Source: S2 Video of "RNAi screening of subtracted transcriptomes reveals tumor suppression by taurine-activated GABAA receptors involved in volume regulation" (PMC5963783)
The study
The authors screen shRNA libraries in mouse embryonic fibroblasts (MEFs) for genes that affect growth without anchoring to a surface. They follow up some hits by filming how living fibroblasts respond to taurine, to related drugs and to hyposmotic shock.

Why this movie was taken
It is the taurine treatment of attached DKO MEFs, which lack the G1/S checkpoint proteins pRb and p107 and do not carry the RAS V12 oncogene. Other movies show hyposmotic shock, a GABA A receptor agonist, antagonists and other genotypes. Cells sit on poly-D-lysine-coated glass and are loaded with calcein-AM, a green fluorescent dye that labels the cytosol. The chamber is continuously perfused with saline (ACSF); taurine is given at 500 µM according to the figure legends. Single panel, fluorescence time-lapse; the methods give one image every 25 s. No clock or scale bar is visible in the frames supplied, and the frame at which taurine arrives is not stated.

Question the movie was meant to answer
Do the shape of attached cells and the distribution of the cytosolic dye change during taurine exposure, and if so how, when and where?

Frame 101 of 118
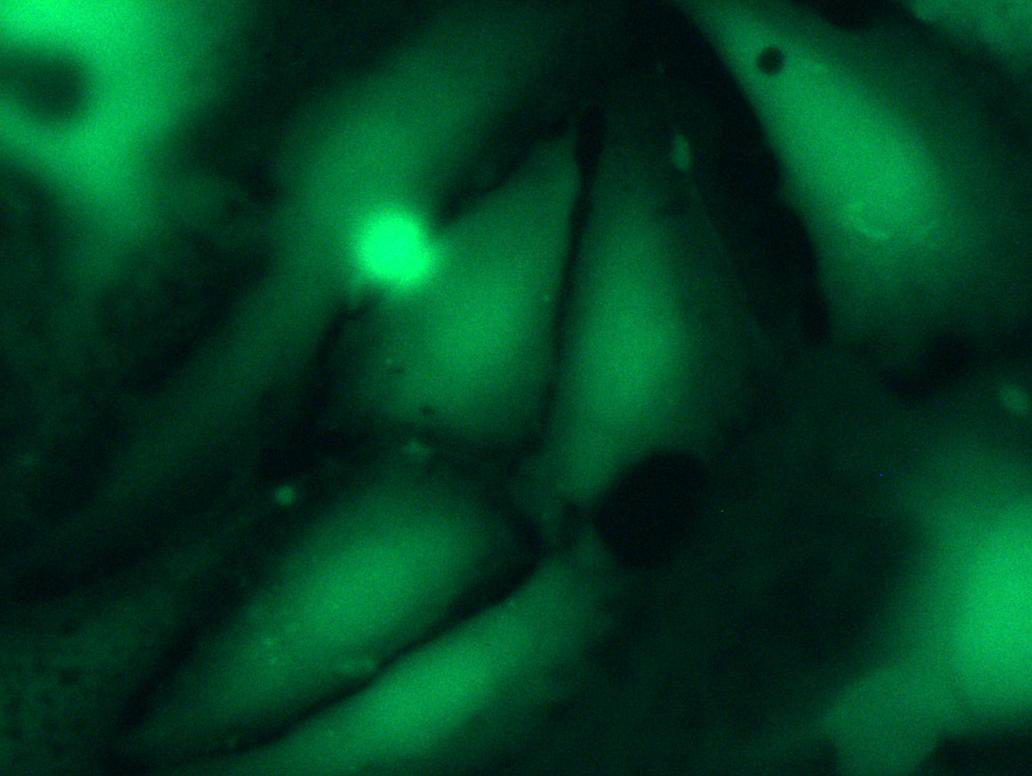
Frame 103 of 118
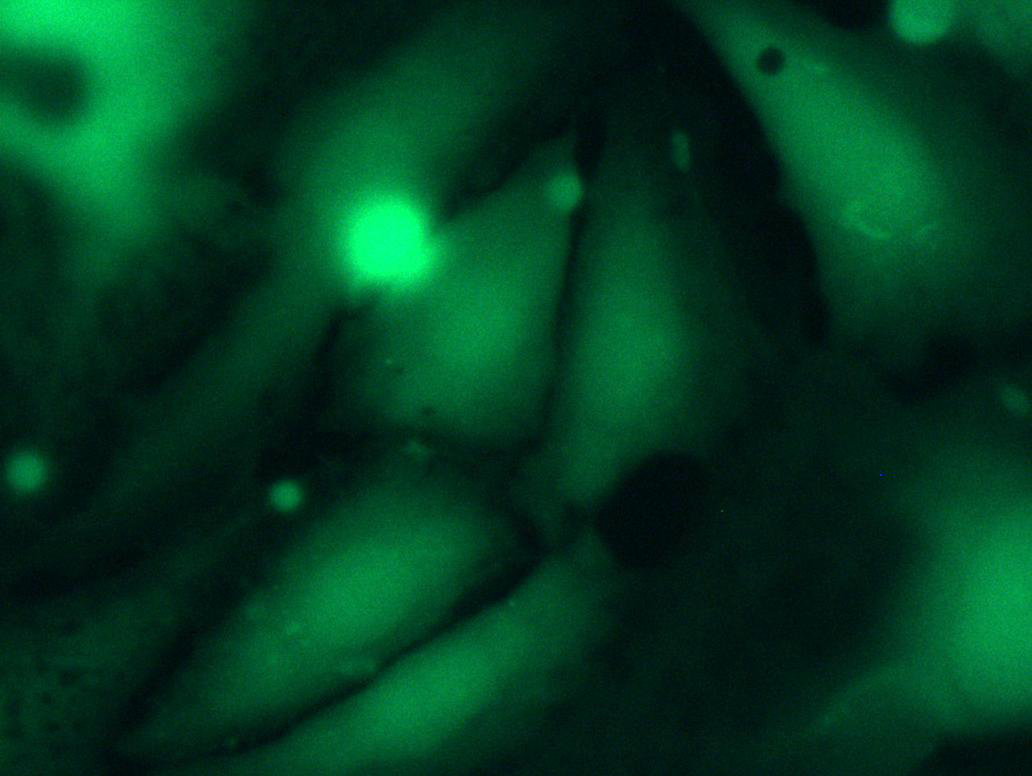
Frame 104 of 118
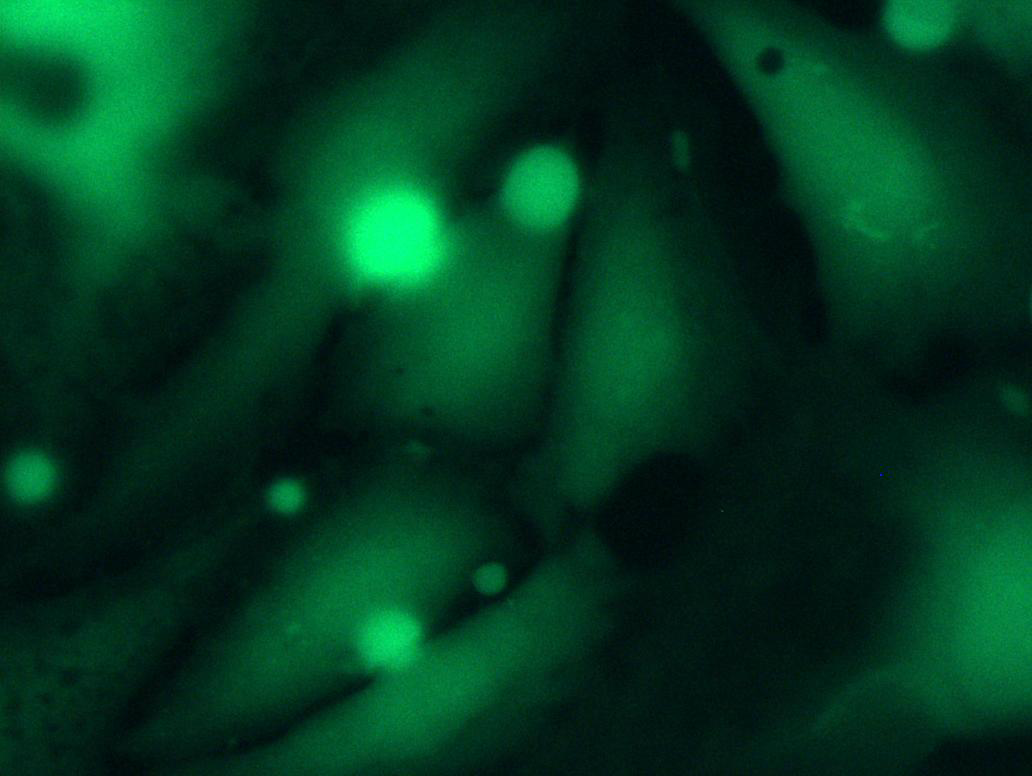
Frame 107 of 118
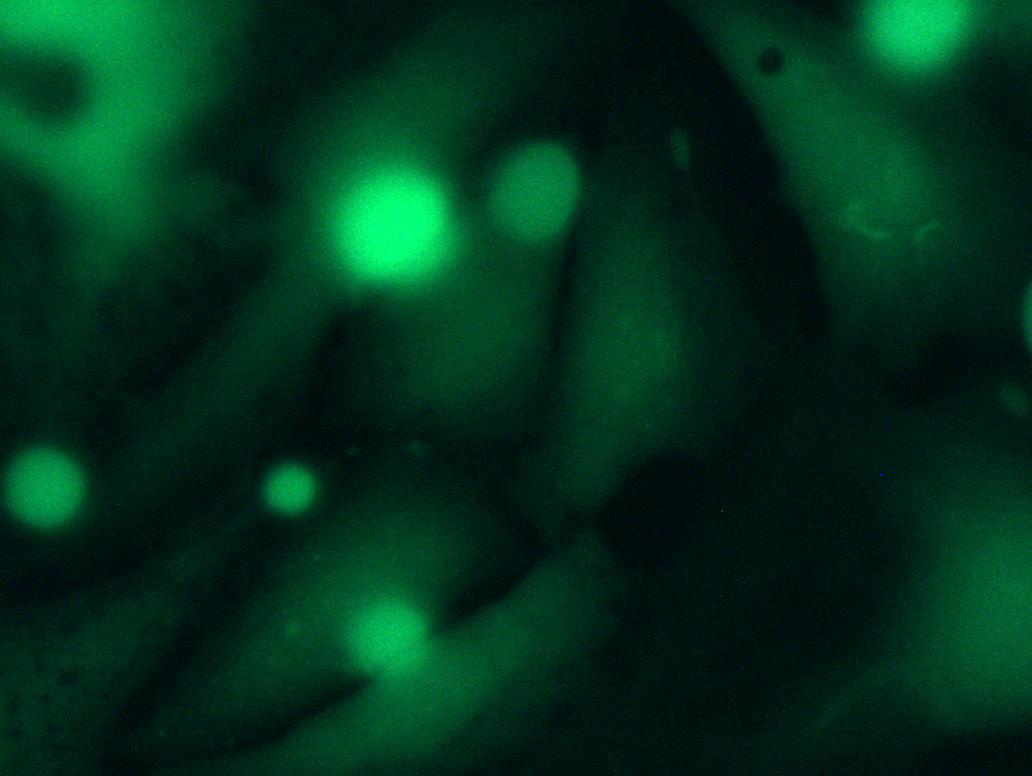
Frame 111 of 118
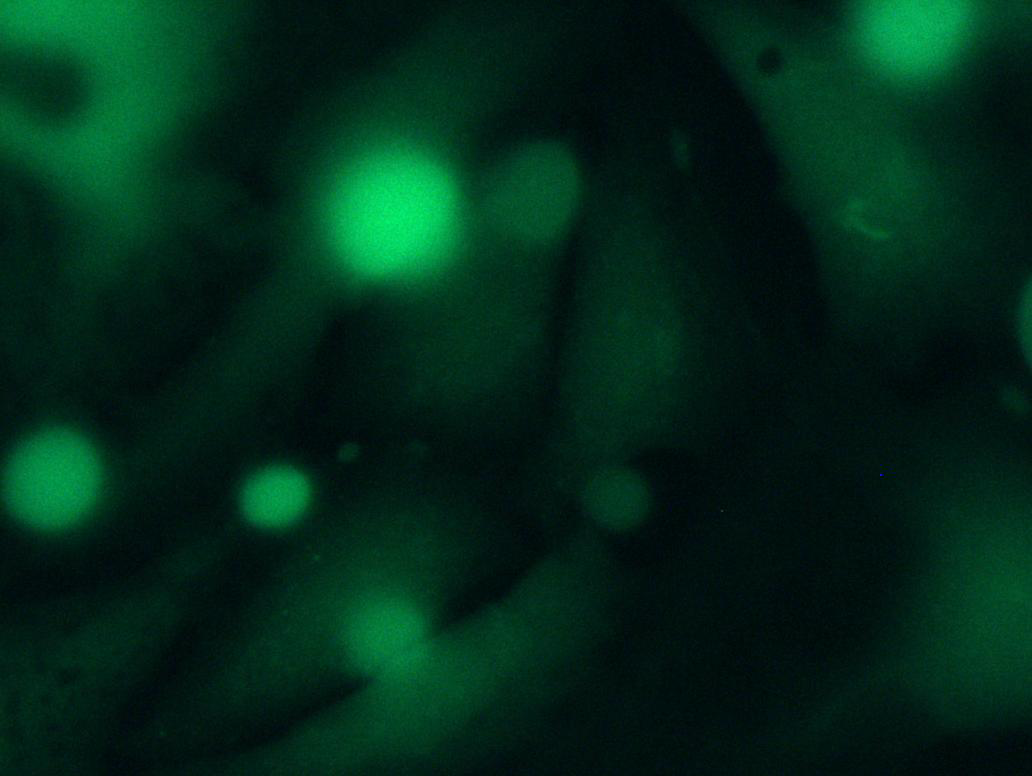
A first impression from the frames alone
Dye leaves the whole neighbourhood almost together, including cells with no bleb of their own in view. Frames: bodies that stay bright through frame 94 fade steeply from about frame 101 whether or not they carry a visible bleb, and the notes record a whole-field loss. Established: calcein passes gap junctions, and fibroblasts are often coupled by connexin 43. Inference: a few permeabilised or blebbing cells could drain their neighbours through junctions, or many cells could open the same large-pore route (connexin or pannexin hemichannels, or an anion exporter). Either would make dye loss a process separate from bleb formation, which the background does not mention.

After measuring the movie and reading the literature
Taurine-treated cells lose their dye, not just reshape
When these fibroblasts balloon during taurine exposure, most of their internal dye leaves the field of view, in all eight cell bodies measured and in at least one before a balloon is seen beside it; how the dye gets out was not tested.

The cause was not tested: no impermeant dye, blocker or bleach-and-refill experiment exists in these files. What can be seen is dye loss. Calcein stays in a cell while the membrane holds it, and 8 of 8 measured bodies lose it by frame 118, six to 0.16-0.26 and two at the left to 0.38 and 0.48 of their earlier signal. This is not lamp or focus: left-hand blebs brighten as bodies fade, the far-left body holds 0.95 at frame 104, and fine detail gains contrast.

The loss is less uniform than first claimed. Three of eight bodies cross half signal within 0.1 frame of each other; the others follow over 12 frames, broadly right to left. One of eight clearly fades before a bleb is seen near it: it is at 0.76 by frame 102, with nearby blebs at 103 and 110. Bleb ownership is uncertain, and a bleb above focus cannot be excluded. Two bodies drop abruptly as blebs appear, and two begin after one.

The paper says protrusions sequester the dye. In S2 that is a minor share: bleb areas gain at most 8 points of the original signal while the rest loses 65. Loss accompanies blebbing in 3 of 3 responding movies, weakly in S8 (1 of 9 bodies), and is absent in 2 of 2 non-responding ones.

Do leaky cells drain neighbours? The evidence is mixed. Against: the centre cell lags the body beside it, then drops by its own step; one S8 cell collapses without draining its neighbour; published Cx26 permeability implies thousands of channels, under assumed volume. For: the S2 trio fades as one, 5 of 6 S3 bodies start within three frames, and in S1 one cell fades in step with a bleb on the neighbouring spindle. The S1 collapses begin from saturated pixels, so their abruptness is uncertain.

I favour, at about even odds, cells becoming leaky individually under a shared stimulus; junctional drain and regulated release remain open. Ballooning with small-molecule leakage is known from lytic death. What is left as new is this setting and loss beyond what blebs take up. Fig 4 shows dimmer bodies without discussing lost dye; Fig 5 counts protrusions only. Fig 4B, captioned taurine, shows by eye the field of the video labelled hyposmotic, so treatment labels need checking.

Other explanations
1. Drain through gap junctions from a few leaky cells (about 20%). For: 3 of 8 S2 bodies (D, E, F) fade as one, 5 of 6 S3 bodies start together, and the S1 lower-right cell fades with the spindle's bleb. Against: C, beside D, lags it (C/D rises from 1.00 to 1.24 by frame 103), then drops in its own step; the S8 neighbour is not drained. In S1 contact between the triangle and the left pair is not clear, so that is weak. Arithmetic: 0.003 cubic um/s per Cx26 channel and an assumed 3,000 cubic um cell need about 5,000 open channels for 11-13% per 25 s. The connexin and the volume are assumptions.
2. Regulated release through hemichannels, pannexin, an anion channel or an exporter (about 20%). For: gradual loss in S2, and D fades before a visible bleb. Against: one abrupt unsaturated collapse in S8. Not separable without blockers.
3. Dye moved into blebs, the paper's wording, as the whole cause (about 4%). For: bleb masks gain. Against: at most 8 points gained against 65 lost elsewhere.
4. Lamp, focus or bleaching (about 3% for the late S2 fall). It explains the 3-4% steps at frames 27, 33 and 70, and may explain most of the slow S8 decline, but not opposite signs in one S2 frame.
5. Unseen blebs above focus: not excluded for D, E or H. It would undo 'before a bleb' but not the dye loss. Quenching of dye inside cells was not tested.

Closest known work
Nearest opened: PMC10987646 (passages). Ferroptotic macrophages bleb and balloon, then become permeable; its model puts swelling first, then small lesions that admit small molecules, then rupture. Same: ballooning and small-molecule leakage. Left as new here: loss of calcein in fibroblasts under a taurine label, and in 1 of 8 bodies before a visible bleb. Not shown here: cell death or rupture.
PMC3599431 (passages): calcein permeability of Cx26 junctions in HeLa pairs. Same dye and route as rival 1; no loss from a sheet.
Read only as search openings, not opened: PMC11639682 (ferroptotic waves, about 5.5 um/min; no scale bar here to compare), PMC3513597 (oncosis with blebbing), PMC11091090 (calcein efflux in astroglia with a connexin blocker), PMC5358335 (Cx43 coupling in fibroblasts).
My ten or fewer title-and-abstract searches found no paper reporting this for taurine or GABA A stimulation of fibroblasts; that is a limited search.

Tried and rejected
Rejected for the late S2 fall: lamp or focus change (opposite signs, regional delay, rising fine contrast); transfer into blebs as a full account (8 points against 65); strict simultaneity (50% times 105.5 to 117.4); a splice at frame 104 (D, E and F show no step there). Disfavoured, not rejected: drain of the whole S2 field through junctions. Set aside: S1 frame 35 and the S3 step near 119, which affect the whole field; the S1 'dim spindle' spot, too dim (4 above floor) to measure; the first spot on body B, contaminated by bleb glare (0.62; a cleaner spot gives 0.27, still beside a bleb and not among the eight).
Corrected from my first version: the claim that synchrony was clear only in S2 (S3 shows it at onset), that touching S1 cells stay undrained (contact unclear, and one S1 group fades together), and that the oval bleb is the only one near D.

